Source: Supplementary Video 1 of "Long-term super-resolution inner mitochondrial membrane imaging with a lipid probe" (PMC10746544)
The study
The authors make small-molecule probes intended for the inner mitochondrial membrane of live cells, and test them for toxicity and for use in several kinds of light microscopy. Each probe is assembled inside the cell from two parts: a lipid-like molecule (MAO-N3) and a far-red dye (SiR-DBCO) that reacts with it.

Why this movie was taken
It is part of the tests of whether labelling affects cells. Cardiomyocytes differentiated from human induced pluripotent stem cells were given 100 nM MAO-N3 for 1 h, then 750 nM SiR-DBCO for 1 h, washed and filmed live at 37 °C and 5% CO2. Single panel, point-scanning confocal, 652 nm excitation; the magenta is presumably the SiR signal (the colour is not stated). No unlabelled control is shown. 213 frames, 0.52 s apart, about 110 s; clock at top right. Field 72.5 × 72.5 µm; scale bar 10 µm.

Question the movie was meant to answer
Do the labelled cell bodies contract, and does the rate of any contraction change during the recording?

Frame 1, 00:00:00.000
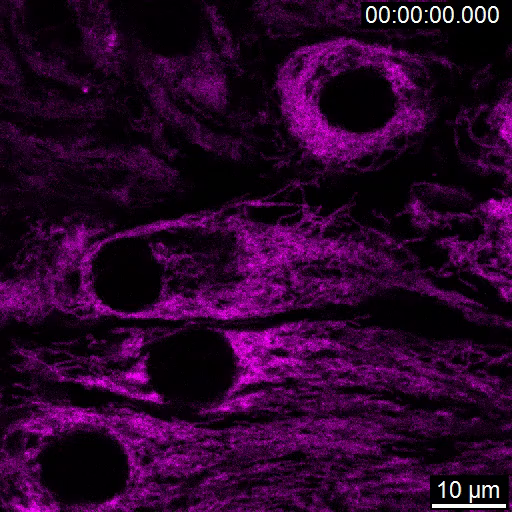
These are human iPSC-derived cardiomyocytes, which typically beat spontaneously in culture. In such cells, membrane depolarisation admits calcium, the sarcoplasmic reticulum releases more, and calcium binding to troponin lets myosin pull on actin; calcium reuptake then relaxes the cell. Both the crossbridges and the calcium pumps consume ATP, made largely at the mitochondrial inner membrane, exactly where this probe is meant to sit. If the assembled dye or its illumination harmed respiration, beating might slow, become irregular or stop. The sarcomeres are unlabelled, so mitochondria must report contraction by being carried along as the cell shortens.

At the start, the cells hold abundant, apparently intact mitochondria. In the elongated lower cells, SiR-labelled mitochondria crowd beside the round, unlabelled nuclei and run in rows along the long axis; the dark slits between rows probably include myofibrils. Above them, one cell packs its mitochondria in a ring around its nucleus, with fine tubules at its edge, so it may be less mature, a non-myocyte, or cut at a different level. I see no widespread fragmentation or swelling, though this does not establish normal function. One frame cannot show whether any cell is contracting, and 0.52 s sampling will catch only a few points per beat.

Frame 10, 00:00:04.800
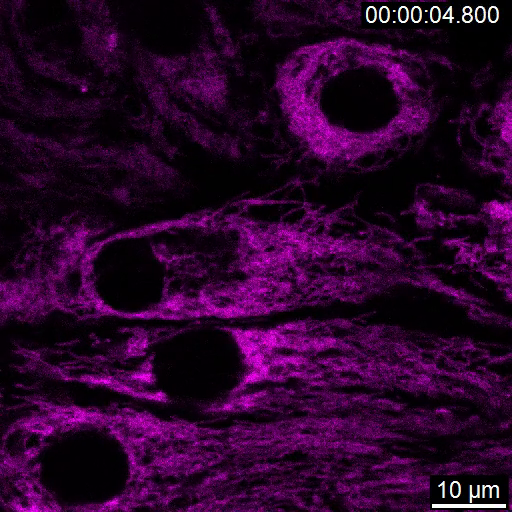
The cardiomyocytes are twitching, about 3.5 s apart so far. By 4.8 s the nucleus of the lower-middle cell has moved about 0.8 µm along the cell's long axis, carrying the mitochondria packed at its end. Mitochondria some 30 µm further along hardly move, so this part of the cell shortens by about 2-3%, while the thin part behind the nucleus follows less and is drawn out. That unequal motion is contraction, not stage drift; the lower-left nucleus barely moves. A first twitch at about 1.1 s, two-thirds as large, had reversed half a second later, as expected when myosin briefly pulls the sarcomeres shorter and calcium reuptake lets them relax. Between the two the cells stay at rest.

Mitochondria beyond the upper cell's tapered end move about 1 µm, but its nucleus only about 0.2 µm, so the upper cell is stretched rather than shortened. The ring-shaped cell's nucleus also lengthens slightly, its front edge moving about 0.3 µm and its back edge about 0.1 µm, which suggests that neighbours pull it. The mitochondrial network keeps its arrangement, with no obvious fragmentation.

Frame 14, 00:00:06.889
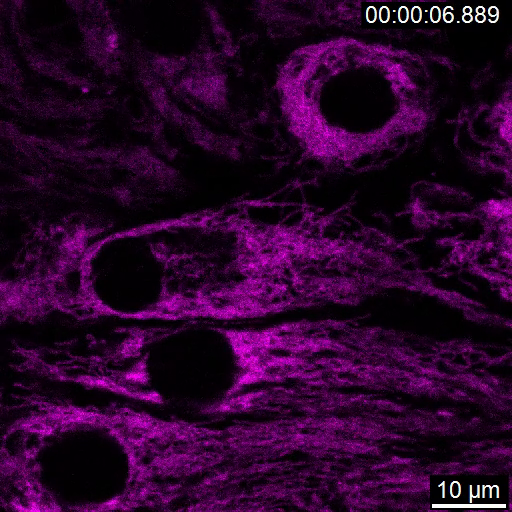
The cardiomyocytes have relaxed. By 5.3 s the lower-middle nucleus has returned almost all the way, carrying its cap of mitochondria back with it, and through 6.9 s it stays close to that position. Relaxation was therefore mostly complete within one frame interval, fitting crossbridges letting go as calcium is pumped back into the sarcoplasmic reticulum and stretched elastic elements such as titin recoil. Neither calcium nor force is measured here.

The upper cell, drawn out during the twitch, recoils at the same time: mitochondria beyond its tapered end return about 1 µm and its nucleus about 0.2 µm. The whole field then rests with no further movement.

The quiet spell after 5.3 s is true diastole, since no cell moves in any frame. The mitochondrial rows return to their earlier arrangement, showing reversible deformation rather than network remodelling.

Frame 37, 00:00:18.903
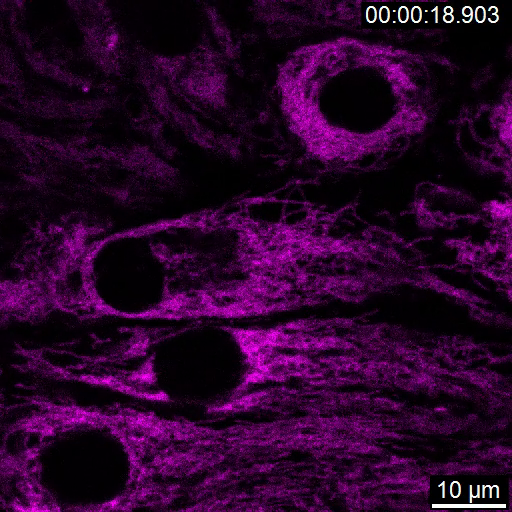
The cardiomyocytes beat five times in this interval, at about 8.5, 11.1, 14.7, 16.8 and 18.9 s, with gaps of roughly 2-3.6 s, so the rhythm is spontaneous but uneven. At 18.9 s the lower-middle cell is caught near peak: its nucleus and the mitochondria at its end sit about 0.9 µm along the cell's axis, in the same direction as at 4.8 s. The repeated path suggests that the same myofibrils and attachments deform the cell each time.

The scan sweeps from the ring-shaped cell down to the lower cells, so one beat can look large in one cell and small in another. At 8.5, 14.7 and 16.8 s the ring-shaped cell moves 0.3-0.4 µm and mitochondria beyond the upper cell's tapered end 0.5-0.9 µm, while the lower-middle nucleus, reached later, is displaced only 0.2-0.3 µm, probably already relaxing. At 11.1 s the lower cells are caught instead, by about half a micrometre. These size differences are therefore mostly timing, not weak beats.

Around the upper cell's edge, fine tubules gradually look different, probably from slow mitochondrial movement or a small focus change, without obvious fragmentation.

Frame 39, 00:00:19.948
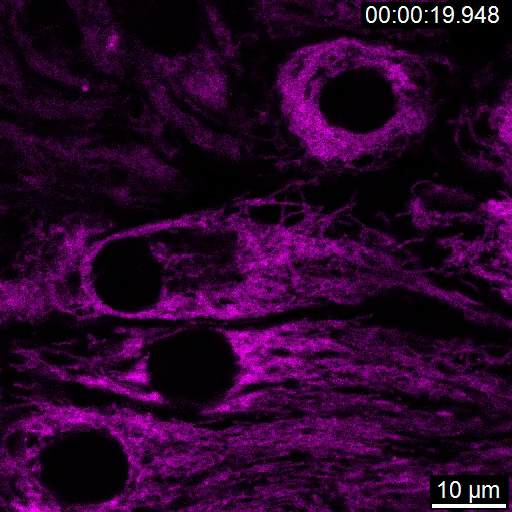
The lower-middle cardiomyocyte has relaxed again. Its nucleus and the mitochondria packed against it have travelled back about 0.9 µm along the cell's axis, to near the 6.9 s position. Nearly all of that return was done by 19.4 s, with little further movement by 19.9 s. This repeats the fast recoil after the 4.8 s twitch, so calcium removal and crossbridge release probably still work promptly about 15 s later, though neither is measured.

The nucleus of the cell above returns only about 0.2 µm, while mitochondria beyond that cell's tapered end recoil about 1.1 µm in the same direction, slightly more than the lower-middle nucleus. The upper cell was therefore being drawn out between the two. Whatever lies beyond its end may be relaxing alongside its neighbours through gap junctions, or may itself be carried by mechanical attachment; these frames cannot separate the two.

The ring-shaped cell hardly moves, probably because the scan passed it before this beat began. The mitochondrial rows return without visible breakage.

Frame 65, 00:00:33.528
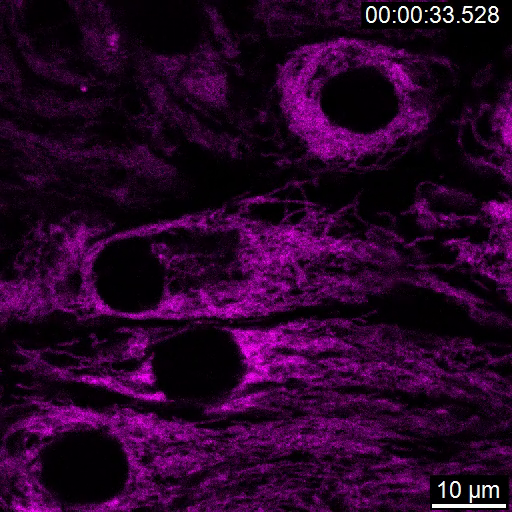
The cardiomyocytes beat four times between 19.9 and 33.5 s, at about 22.6, 25.2, 28.8 and 33.5 s. The gaps are about 2.5-4.8 s, so spontaneous firing varies from beat to beat. At 33.5 s the lower-middle cell is contracting: its nucleus and adjoining mitochondria have moved 0.7-0.9 µm toward the long, mitochondria-filled part of the cell, nearly as far as at 18.9 s. At 25.2 and 28.8 s it moves only about 0.2 µm, but the ring-shaped cell, scanned earlier, moves almost 0.4 µm, so these were ordinary beats caught late below.

Mitochondria beyond the upper cell's tapered end move the same way by slightly over 1 µm, further than the nearer nuclei; the nucleus above shifts about 0.2 µm and the lower-left one nearly stays still. If only the upper cell were shortening toward its own centre, that far end should be drawn inward. Instead this cell is stretched by about 2%, so contracting cells near or beyond the field edge are probably pulling it.

The mitochondrial rows remain continuous, with no obvious fragmentation.

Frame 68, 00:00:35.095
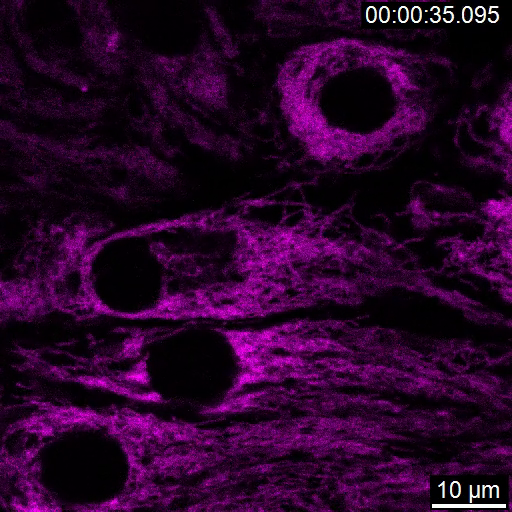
The lower-middle cardiomyocyte has relaxed from the 33.5 s twitch. By 34.1 s its nucleus and the mitochondria packed against it have made nearly all of the 0.7-0.9 µm return, and they hold that position through 35.1 s. This is as fast as the recoils after 4.8 and 18.9 s, so I see no sign of relaxation slowing, as might be expected if failing ATP supply impaired calcium reuptake or crossbridge detachment. A modest slowing would be invisible at this sampling.

The neighbours recoil with the same unequal sharing as before: the nucleus above returns about 0.2 µm, the lower-left one hardly moves, and mitochondria beyond the upper cell's tapered end return slightly over 1 µm. The ring-shaped cell's nucleus comes back too, its front edge further than its back edge, so it shortens as the pull on it ends. The rows and edge tubules keep their connections, so the network is again deformed reversibly. No cell moves again before 35.1 s.

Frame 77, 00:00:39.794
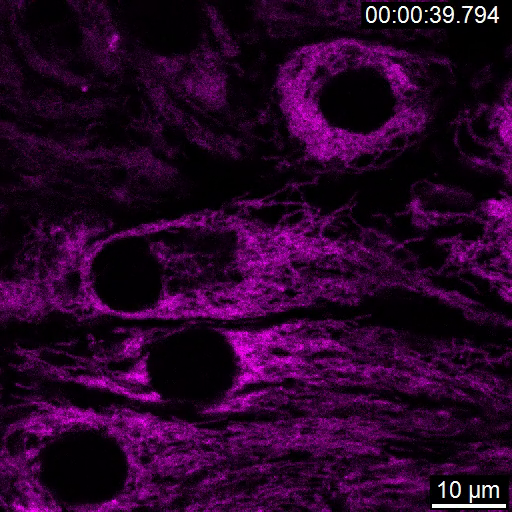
The cardiomyocytes spend most of this interval at rest, broken by one beat at about 36.7 s, some 3.1 s after the last. The lower-middle nucleus and its adjoining mitochondria are displaced roughly half a micrometre in the usual contraction direction, then are back within a frame and stay at rest through 39.8 s. Mitochondria beyond the upper cell's tapered end move slightly over 1 µm at the same moment, as in the largest twitches, so this is an ordinary beat whose lower part was scanned while tension was falling, not a weak one.

The ring-shaped cell's nucleus shifts about half a micrometre and lengthens: its front edge moves about 0.7 µm and its back edge only about 0.3 µm. A cell shortening around its own nucleus would be expected to compress it, so this cell is probably being pulled from one side, although it could also contract weakly.

No other movement occurs between the twitches, so no beat is hidden here. Fine mitochondria at the upper cell's edge differ slightly after recoil, from slow movement or a focus change; the main rows persist without obvious fragmentation.

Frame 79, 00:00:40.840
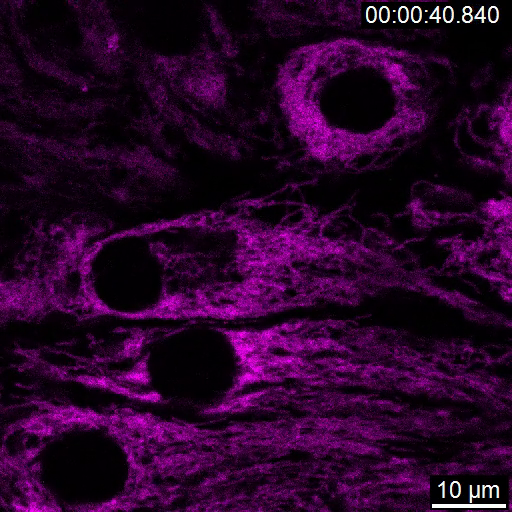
The cells go through another brief twitch and relax within this second. At 40.3 s the ring-shaped cell's nucleus has moved about half a micrometre in the usual contraction direction, and mitochondria near the upper cell's tapered end and beyond it move about 0.6-0.8 µm, yet the lower-middle nucleus shifts only about 0.3 µm and the lower-left one hardly at all. All are back by 40.8 s.

At other beats the lower-middle nucleus moved 0.7-0.9 µm while the ring-shaped cell moved little. The image is scanned from the ring-shaped cell downward, so here it caught that region near peak displacement and reached the lower cells about a quarter of a second later, probably as crossbridges were already releasing. A twitch therefore lasts well under half a second at half height, and the ring-shaped cell's stillness at earlier beats reflects timing, not absent coupling. Its nucleus again lengthens, as if pulled.

This twitch comes about 3.6 s after the last, with nothing in between. The mitochondrial network recoils intact.

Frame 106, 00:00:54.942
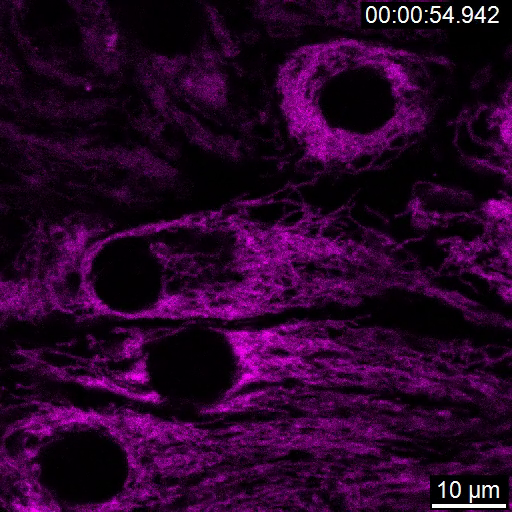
The cardiomyocytes beat once more, at about 43.5-44.0 s, and then stop. Around 43.5 s the lower-middle nucleus shifts about half a micrometre and, in the next sweep, the ring-shaped cell's nucleus about a quarter; all are back by 44.5 s. From then to 54.9 s no cell in the field twitches: the nuclei, the mitochondria beside them and those beyond the upper cell's tapered end all stay within a few hundredths of a micrometre of rest. At the earlier spacing of 2-5 s, several beats are missing.

Because every cell falls silent together, the trigger has probably failed, either at a pacemaking cell, perhaps outside the field, or in conduction from it. Neither voltage nor calcium is imaged, so loss of contractile response cannot be ruled out. The cells pause at their relaxed length, so this is not contracture, the rigid shortening expected if severe ATP loss or calcium overload kept crossbridges attached. Spontaneous irregularity, the probe or the light could each be responsible; without unlabelled cells these frames cannot choose.

The mitochondria keep their arrangement through the pause, without obvious fragmentation.

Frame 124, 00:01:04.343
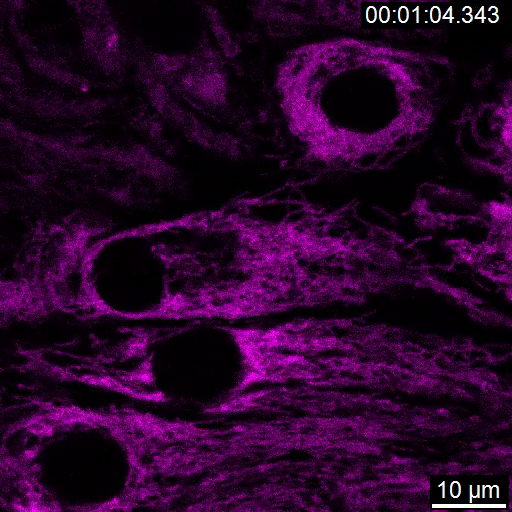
The cardiomyocytes start beating again at about 56.5 s, ending a pause of nearly 13 s, and the whole field resumes together. In that first beat the ring-shaped cell's nucleus and mitochondria beyond the upper cell's tapered end move about 0.3-0.4 µm, while the lower-middle cell, scanned later, moves only about 0.1 µm. The next beats come near 61.5 s, about 5 s later, and at 64.3 s, under 3 s after that, so the rhythm returns slowly and then quickens.

At 64.3 s the lower-middle nucleus and the mitochondria at its end have moved 0.7-0.8 µm along the usual path, and those beyond the upper cell's tapered end slightly over 1 µm, as before the pause. Contractile strength has therefore returned in full, which fits a lapse of triggering better than lasting damage to ATP supply or myofibrils, though neither is measured.

The nucleus above moves about 0.2 µm, the ring-shaped cell's about 0.4 µm, and the lower-left one hardly at all. The mitochondrial rows shift without obvious fragmentation.

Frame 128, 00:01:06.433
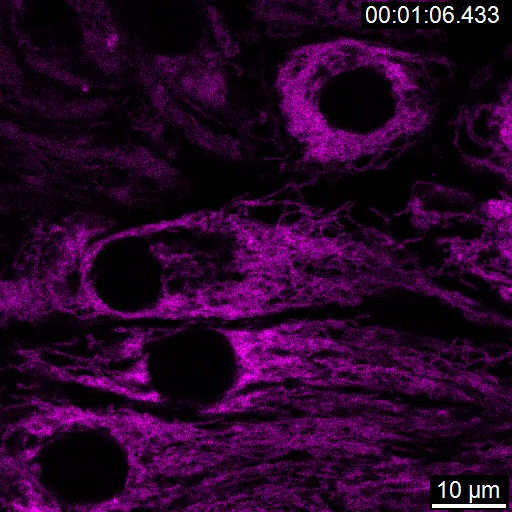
The lower-middle cardiomyocyte has finished the 64.3 s twitch and entered a diastole-like rest. Its nucleus and the mitochondria against it recoil 0.7-0.8 µm by 64.9 s and hold that position through 66.4 s, so relaxation still fits largely within one frame interval after more than a minute of imaging and after the long pause. Calcium reuptake and crossbridge release therefore probably remain prompt, though neither is measured.

The nucleus above returns about 0.2 µm, the ring-shaped cell's about 0.4 µm, and the lower-left one hardly moves. Tubules along the upper cell's edge come back about 0.4 µm and mitochondria beyond its tapered end slightly over 1 µm, again linking the cells mechanically, electrically or both.

Slits between the lower-middle cell's mitochondrial rows look slightly clearer at rest, as if shortening crowds the rows a little. No obvious fragmentation follows. No cell moves during this rest of about 1.6 s, which is still shorter than the usual gap between beats.

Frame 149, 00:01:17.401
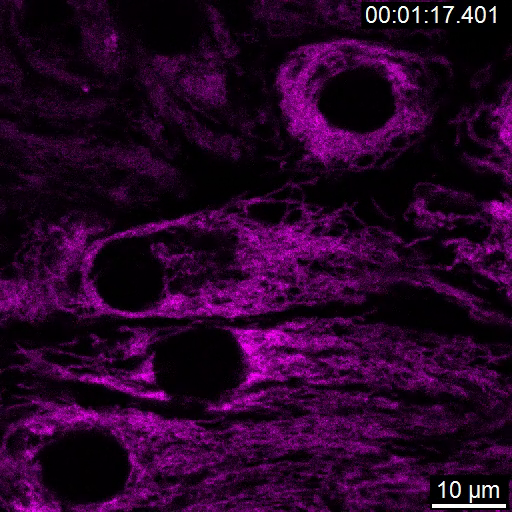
The cardiomyocytes beat steadily through this interval, at about 67.5, 69.6, 71.7, 74.3 and 77.4 s. The gaps are roughly 2-3.3 s, at the quick end of the range before the pause, so beating has recovered fully and shows no slowing here. At 77.4 s the lower-middle cell is near peak: its nucleus and the mitochondria at its end sit about 0.9 µm along the usual path, matching the earliest twitches, with no sign that calcium release or ATP supply for myosin is weakening, though neither is measured.

The nuclear edge facing the long, mitochondria-filled part moves slightly further than the opposite edge, about 1.0 against 0.8 µm, so the nucleus lengthens a little; its two edges are scanned almost together, so movement during the scan cannot explain this.

The nucleus above shifts about 0.2 µm and the ring-shaped cell's not at all, which suits a beat starting after the scan had passed that cell. In the 69.6 and 71.7 s beats the reverse holds: the ring-shaped cell moves and the lower-middle cell has nearly relaxed. I see no obvious fragmentation.

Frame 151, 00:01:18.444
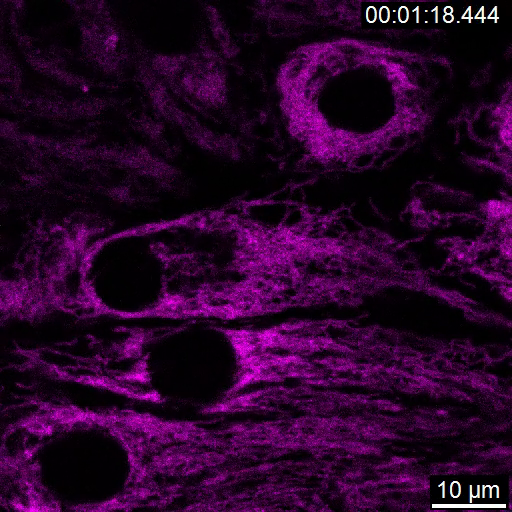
The lower-middle cardiomyocyte relaxes from the 77.4 s twitch, and its nucleus recovers its shape as well as its position. The nuclear edge facing the long, mitochondria-filled part recoils about 1.0 µm and the opposite edge about 0.8 µm, so the nucleus shortens by roughly 0.2 µm, or 1-2% of its length. This is small. Myofibrils or neighbouring cytoplasm pulling on it were probably stretching it, though a slight upward shift of the nucleus or a changed optical section could contribute.

Nearly all the recoil is complete by 77.9 s, with little more by 78.4 s, so relaxation still fits within one frame interval, suggesting calcium reuptake and crossbridge release remain prompt. The slits between mitochondrial rows clear slightly, supporting mild crowding during shortening, although motion blur could also have hidden them.

Mitochondria beyond the upper cell's tapered end recoil about 1 µm and the nucleus above about 0.2 µm; the ring-shaped cell's stays put. I see no fragmentation, and no further beat begins by 78.4 s.

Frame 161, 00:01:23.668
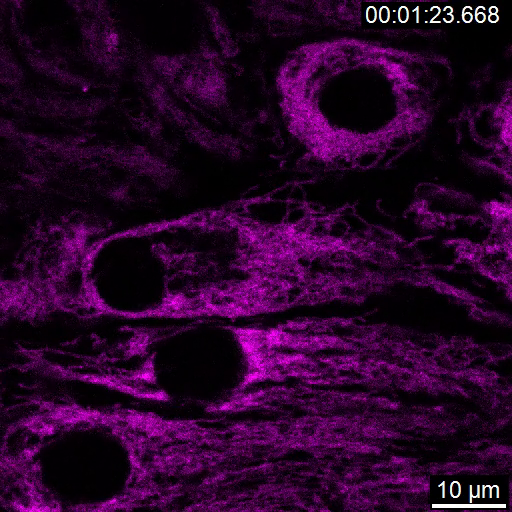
The lower-middle cardiomyocyte beats at 80.5 s and is contracting again at 83.7 s. The gaps are about 3.2 and 3.1 s, as early in the recording, so the rhythm has settled and is not slowing. Its nucleus and the mitochondria at its end move about 0.8-0.9 µm along the usual path each time, so the labelled cell still makes full-sized twitches well past 80 s.

At 83.7 s the nuclear edge facing the long, mitochondria-filled part moves slightly further than the opposite one, roughly 1.0 against 0.9 µm. That repeats the small lengthening at 77.4 s and modestly supports a pull on the nucleus.

The nucleus above shifts about 0.2 µm, but mitochondria beyond that cell's tapered end move about 1.1 µm, so the upper cell is again drawn out. The ring-shaped and lower-left cells' nuclei hardly move; for the ring-shaped cell this again suits a scan that passed too early. At 80.5 s the upper cell is caught less displaced than the lower-middle one, for the same reason. I see no obvious fragmentation.

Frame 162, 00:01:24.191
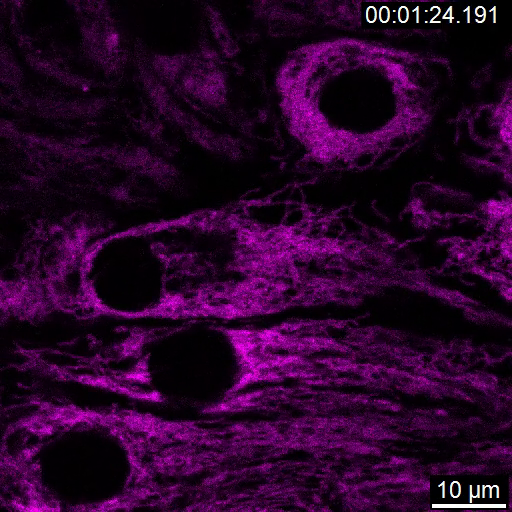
The lower-middle cardiomyocyte relaxes from the 83.7 s twitch, returning almost all the way within a single frame interval. Its nucleus and the mitochondria at its end travel back about 0.9 µm, so rapid release, probably by calcium reuptake and crossbridge detachment, persists well past 80 s. The nuclear edge facing the long, mitochondria-filled part recoils slightly more than the other, about 1.0 against 0.9 µm, so the nucleus shortens a little as tension falls.

In the cell above, recoil grows along its length: about 0.2 µm at the nucleus and about 1.1 µm in mitochondria beyond its tapered end, some 40 µm away. This cell was therefore stretched by about 2% during the twitch, by stronger shortening further along. A similar pull could also stretch the lower-middle nucleus, so nuclear tethering to its own myofibrils is not the only explanation. The ring-shaped and lower-left nuclei hardly move.

Slits between mitochondrial rows clear slightly again, without obvious fragmentation.

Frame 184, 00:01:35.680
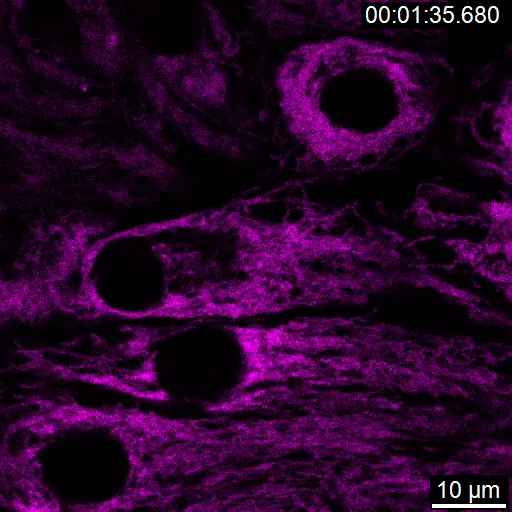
The lower-middle cardiomyocyte twitches four times in this interval, at about 85.8, 89.4, 92.0 and 95.7 s, and is at rest between them. The gaps are roughly 2.2, 3.6, 2.6 and 3.6 s, as variable as in the first 40 s and no longer on average, so beating is not slowing. Its nucleus and the mitochondria at its end move 0.7-0.9 µm each time along the usual path, so shortening shows no visible weakening after more than 95 s.

At 95.7 s the two edges of the nucleus move almost equally, both about 0.9 µm, so the slight stretching seen at 77.4 and 83.7 s is not evident in every twitch. The nuclei above shift about 0.2-0.3 µm, mitochondria beyond the upper cell's tapered end about 1.2 µm, and the lower-left nucleus barely moves. The ring-shaped cell's nucleus lengthens slightly again, its front edge moving further than its back.

The mitochondrial rows are carried along without obvious fragmentation.

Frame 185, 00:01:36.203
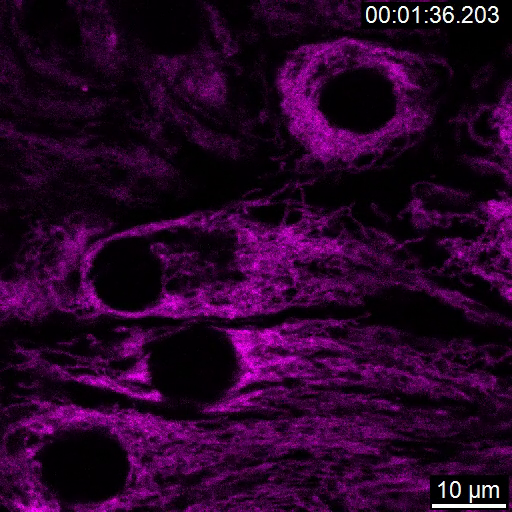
The lower-middle cardiomyocyte relaxes from the 95.7 s twitch, its nucleus and adjoining mitochondria travelling back about 0.9 µm in one frame interval. Recoil this late looks as quick as after the first twitches, so calcium reuptake and crossbridge release probably remain prompt after more than 95 s of imaging, although a modest slowing could go unseen. Both nuclear edges return by about the same amount, so the nucleus keeps its length this time.

Recoil fades sideways: mitochondria tapering beneath the nucleus move only about 0.4 µm, and the lower-left nucleus hardly moves. The cytoplasm therefore shears between neighbours, probably because that lower cell is held more firmly or shortens about a different point. The two nuclei above return about 0.2-0.3 µm, but mitochondria beyond the upper cell's tapered end about 1.2 µm, so the upper cell, drawn out during the twitch, recoils to its resting length.

Slits between mitochondrial rows clear slightly again, without obvious fragmentation.

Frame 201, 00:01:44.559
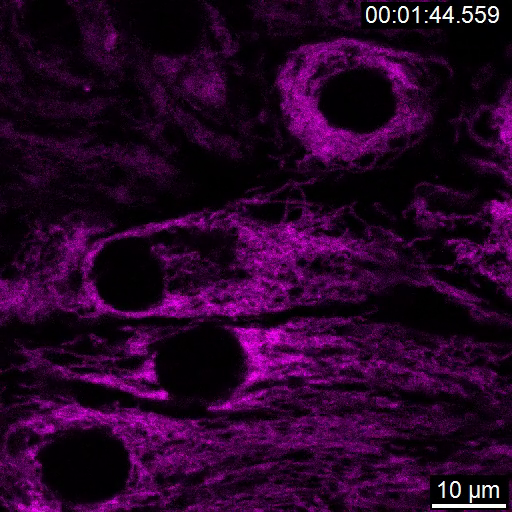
The cardiomyocytes beat three times here, at about 97.8, 101.9 and 104.6 s. The gaps are roughly 1.9, 4.2 and 2.8 s, so a short interval is followed by a long one and the average stays near 3 s; beating is irregular but not slowing. At 104.6 s the lower-middle cell is caught at full size: its nucleus and the mitochondria at its end have moved about 1 µm along the usual path, so shortening shows no visible weakening near the end of this recording.

The nuclear edge facing the long, mitochondria-filled part moves slightly further than the opposite one, about 1.1 against 1.0 µm, consistent with occasional slight stretching. The nucleus above shifts about 0.2 µm; the ring-shaped and lower-left nuclei hardly move.

At 97.8 and 101.9 s the picture is reversed: the ring-shaped cell's nucleus moves clearly and the lower-middle one only about 0.3 µm, because the scan reached the lower cells when they were already relaxing. Mitochondrial rows remain without obvious fragmentation.

